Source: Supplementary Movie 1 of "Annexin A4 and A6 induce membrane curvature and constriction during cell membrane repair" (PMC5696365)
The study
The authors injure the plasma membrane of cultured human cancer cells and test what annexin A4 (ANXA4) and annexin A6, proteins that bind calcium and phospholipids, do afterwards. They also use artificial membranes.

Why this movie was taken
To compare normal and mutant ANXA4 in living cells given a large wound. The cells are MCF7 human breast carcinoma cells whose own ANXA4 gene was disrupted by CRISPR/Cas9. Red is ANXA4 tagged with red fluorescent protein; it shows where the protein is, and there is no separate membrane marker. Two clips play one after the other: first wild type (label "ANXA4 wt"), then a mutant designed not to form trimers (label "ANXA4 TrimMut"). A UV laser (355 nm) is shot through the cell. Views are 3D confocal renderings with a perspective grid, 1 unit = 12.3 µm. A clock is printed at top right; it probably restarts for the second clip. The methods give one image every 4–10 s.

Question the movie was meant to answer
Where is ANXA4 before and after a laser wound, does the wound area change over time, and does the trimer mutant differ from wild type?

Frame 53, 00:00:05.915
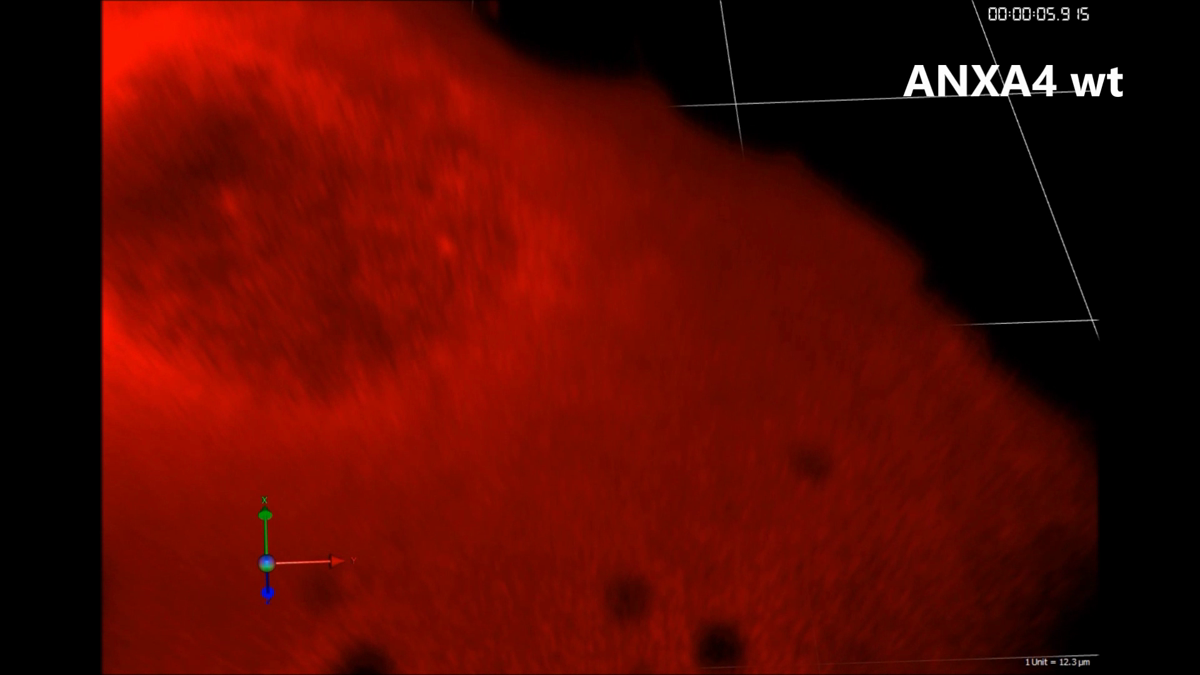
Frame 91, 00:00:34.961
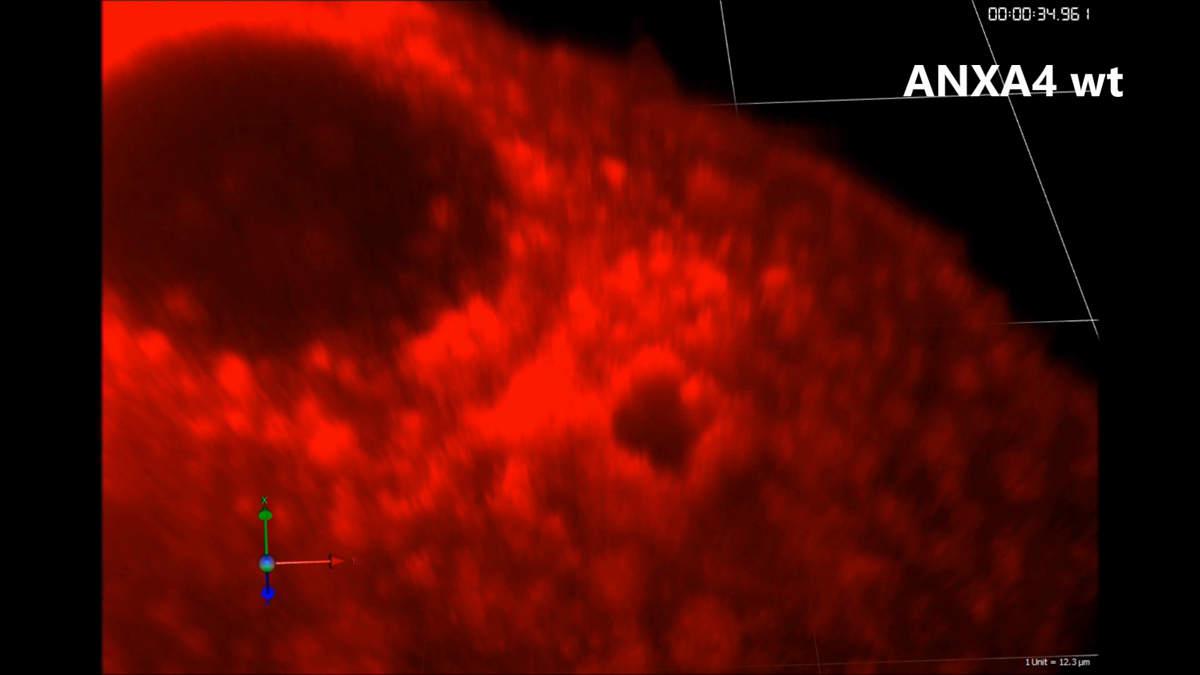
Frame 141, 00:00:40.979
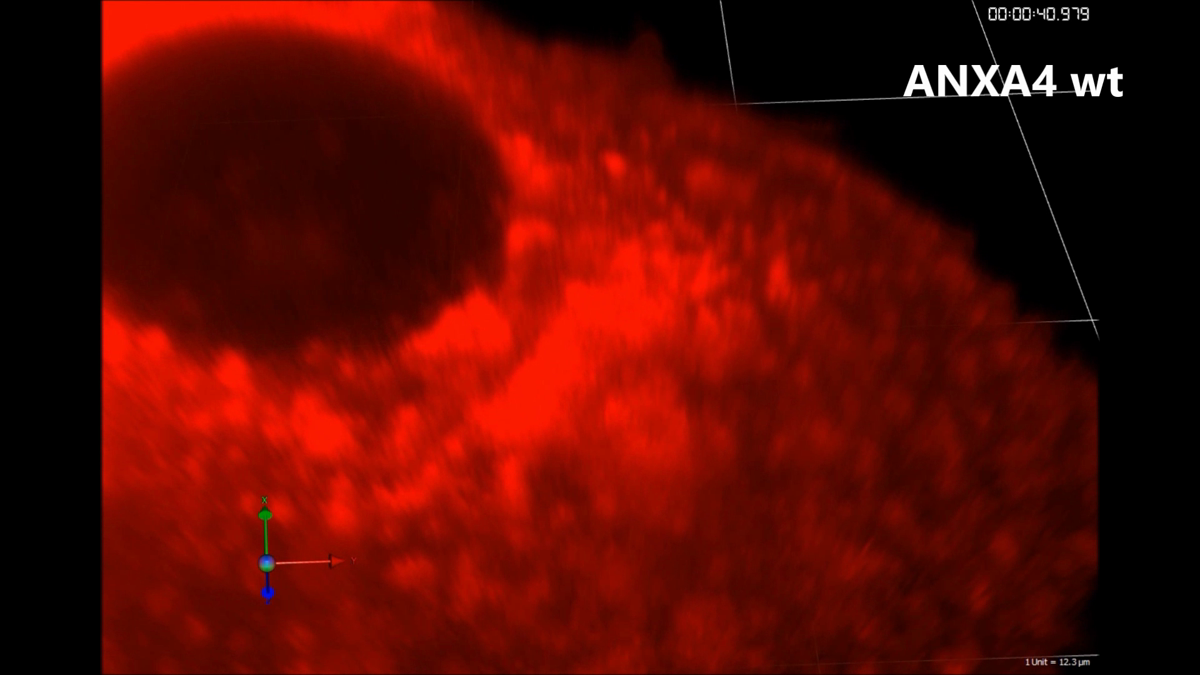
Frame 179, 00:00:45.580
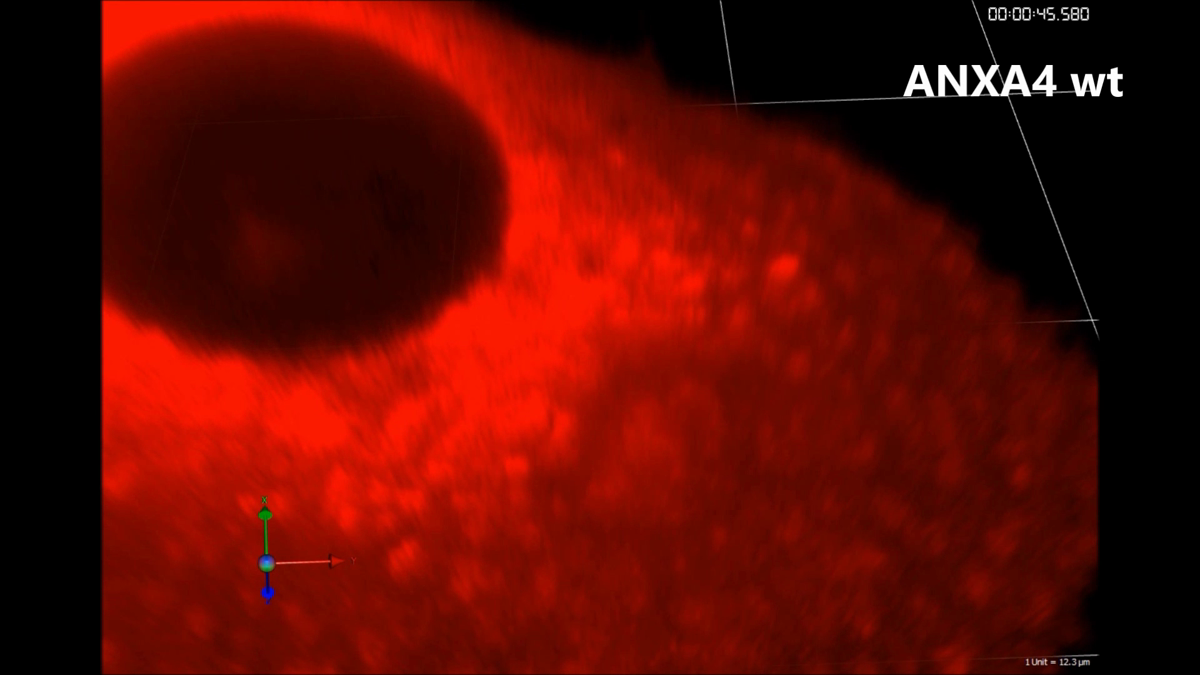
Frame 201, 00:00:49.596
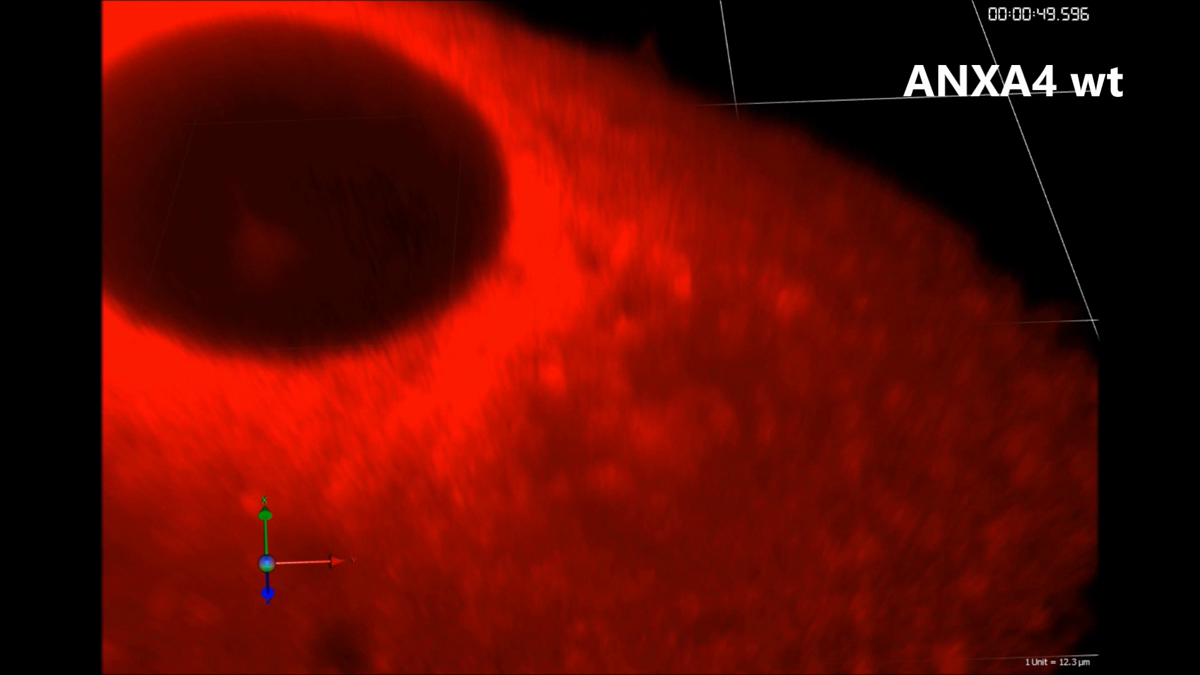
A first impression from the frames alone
ANXA4 signal drops in the nucleus after a cytoplasmic wound, strongly in wild type and weakly in the trimer mutant, and does not recover. Seen: the wild-type nucleus is only modestly dim until 5.9 s and clearly dark by 30.6 s. It darkens further until about 47.8 s, after the gap has filled. The mutant nucleus dims modestly by 13.1 s and then stays near that level to 58.6 s, although the clumps disperse by 17.9-20 s. Known: a tagged protein of this size probably crosses nuclear pores slowly, so loss within seconds to tens of seconds needs explaining. Inference: nuclear ANXA4 may bind the nuclear envelope, leave through pores opened or altered by calcium, or be trapped by cytoplasmic membranes, with trimers making the trap stronger. The difference in size could be the more informative part, because it would link trimer formation to nuclear depletion. Expression, depth and wound severity differ between the two cells.

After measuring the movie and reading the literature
Nucleus darkens after wounding; viewing depth likely contributes
After a laser wound the nucleus looks darker in all three filmed cells, but signs that a different layer of the cell comes into view, and only one cell per version of the protein, mean the movie does not show that trimers draw the protein out of the nucleus.

What is missing comes first. No raw stack, nuclear envelope marker or inert nuclear protein is available, so no test here separates protein loss from a change in the layer viewed in the wild-type cell.

The darkening itself is confirmed in 3 of 3 filmed cells. In wild type the nuclear signal goes from about 125 to 76 in the first image after the wound and to 47 by the end; in the mutant from 173 to 146, then slowly to 120. In Movie 3, ANXA4-RFP and ANXA6-GFP both fall. The slow mutant decline accompanies a falling whole field and may be bleaching.

I favour, at about 60%, a change in how much cytoplasm lies over the nucleus. In wild type a mottled patch with a blurred border becomes a smooth oval of the same radius. In Movie 3 the darkening crosses the nucleus from upper right to bottom, reaching half at frames 24, 29, 34 and 39 in successive regions; mobile nuclear protein should even out much faster. One nucleolus-like spot gains contrast, although two other spots were unusable. In the mutant, nucleolus and nucleoplasm lose nearly equal counts (-31.9, -29.8), as removal of a haze would give. ANXA6-GFP, expected mainly outside nuclei, falls too.

Several measurements go against this. After correction for contrast, wild-type texture and edge sharpness hardly change at the step. The mutant edge does not clearly sharpen at its step, and its loss is nuclear: nuclear regions drop to 0.80-0.89 while cytoplasm on the left keeps 0.93-0.99. In Supplementary Fig. 4a, one cell with a sharp nucleus beforehand becomes evenly dark with a bright rim. Real movement of nuclear ANXA4 to the envelope is therefore possible, about 45% as a contributor. That cell is described as dying, and the one 2D wild-type cell in Supplementary Fig. 2a shows no evident loss (by eye).

The trimer link is untested. There is one cell per protein. They differ in starting depth, in first image after injury (0 s and 3 s in Fig. 2) and in how far clumps spread. Supplementary Fig. 1m, with both proteins in one HeLa cell, measures only the wound site, and the mutant band is weaker in Supplementary Fig. 1j.

The source displays these nuclei without comment in the passages read. I found no open paper measuring the loss; older reports of calcium-driven envelope binding are known to me only from memory. The finding is best treated as a probable imaging-geometry effect that may hide a real, probably ordinary, component.

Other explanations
RIVAL 1, real loss by calcium-driven binding to the nuclear envelope: about 25% as main cause, about 45% that it contributes in wild type. For: 1 cell, Supp. Fig. 4a right (wild-type ANXA4, ANXA6 siRNA), sharp nucleus before, evenly dark with thin bright rim at 25 s; wild-type vacuoles gain a coat (3 of 4 ROIs go from 0.68-0.92 to 1.14-1.24); the mutant drop is nucleus-selective. Against: that cell is described as dying; no rim resolvable in the saturated movie; the nucleus darkens further as clumps disperse, when bound protein should return; 1 of 1 2D wild-type cell shows no evident loss (by eye). RIVAL 2, exit through pores and cytoplasmic trapping: about 7%. For: perinuclear signal rises. Against: it also rises for ANXA6-GFP (92 to 168); the sweep. RIVAL 3, trimers set the size of the loss: about 7%. For: -40% versus -15.5%. Against: one cell each, different starting depth, delay, spread of clumps and probably expression (TrimMut band weaker in MCF7 lysate, Supp. Fig. 1j). RIVAL 4, bleaching: about 3% for the step, likely for the mutant tail; wild type was flat before injury. RIVAL 5, display scaling: under 5%; wild-type cytoplasm stays within about 25% while the nucleus falls 63%. Rival 3 can coexist with rivals 1-2.

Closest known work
Nearest opened: PMC5696365, the source: same cells and wounds, nuclear darkening displayed but not measured or discussed. What is left beyond it: the measured drop and the depth confound; no demonstrated biology. PMC6491720 (opened at nuclear terms): laser-injured MCF7-derived cells, annexin A7; returned passages report no nuclear depletion. PMC9527316 and PMC6802926, opened by keyword: annexin wound repair, nothing on nuclear loss found. PMC9266233 (opened): nuclear annexin A1 review, no match for nuclear envelope. PMC3511559 (abstract only): annexin A2 accumulates in nuclei after genotoxic agents, the opposite direction. From memory only, not found in the open search: older reports that calcium moves nuclear annexins to the nuclear envelope; if right, rival 1 is already known.

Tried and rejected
Bleaching as cause of the step: wild type flat before injury. In-plane nuclear swelling: radius unchanged. Nucleus/ring ratio: ring saturates. Vacuole visibility as focus marker: vacuoles become coated. Red-green texture correlation as proof of overlying cytoplasm: 0.66 before, but stays 0.53-0.92 after, not decisive. Edge sharpness as stand-alone proof: normalised slope does not improve. Nucleolus test in Movie 3: 2 of 3 spots unusable. Oval body as second excluded compartment: green falls 182 to 40, but red in one ROI falls little and later rises to 123, so it is ambiguous. Ctrl-RFP figure and Supp. Fig. 1m as controls: no nuclear readout.

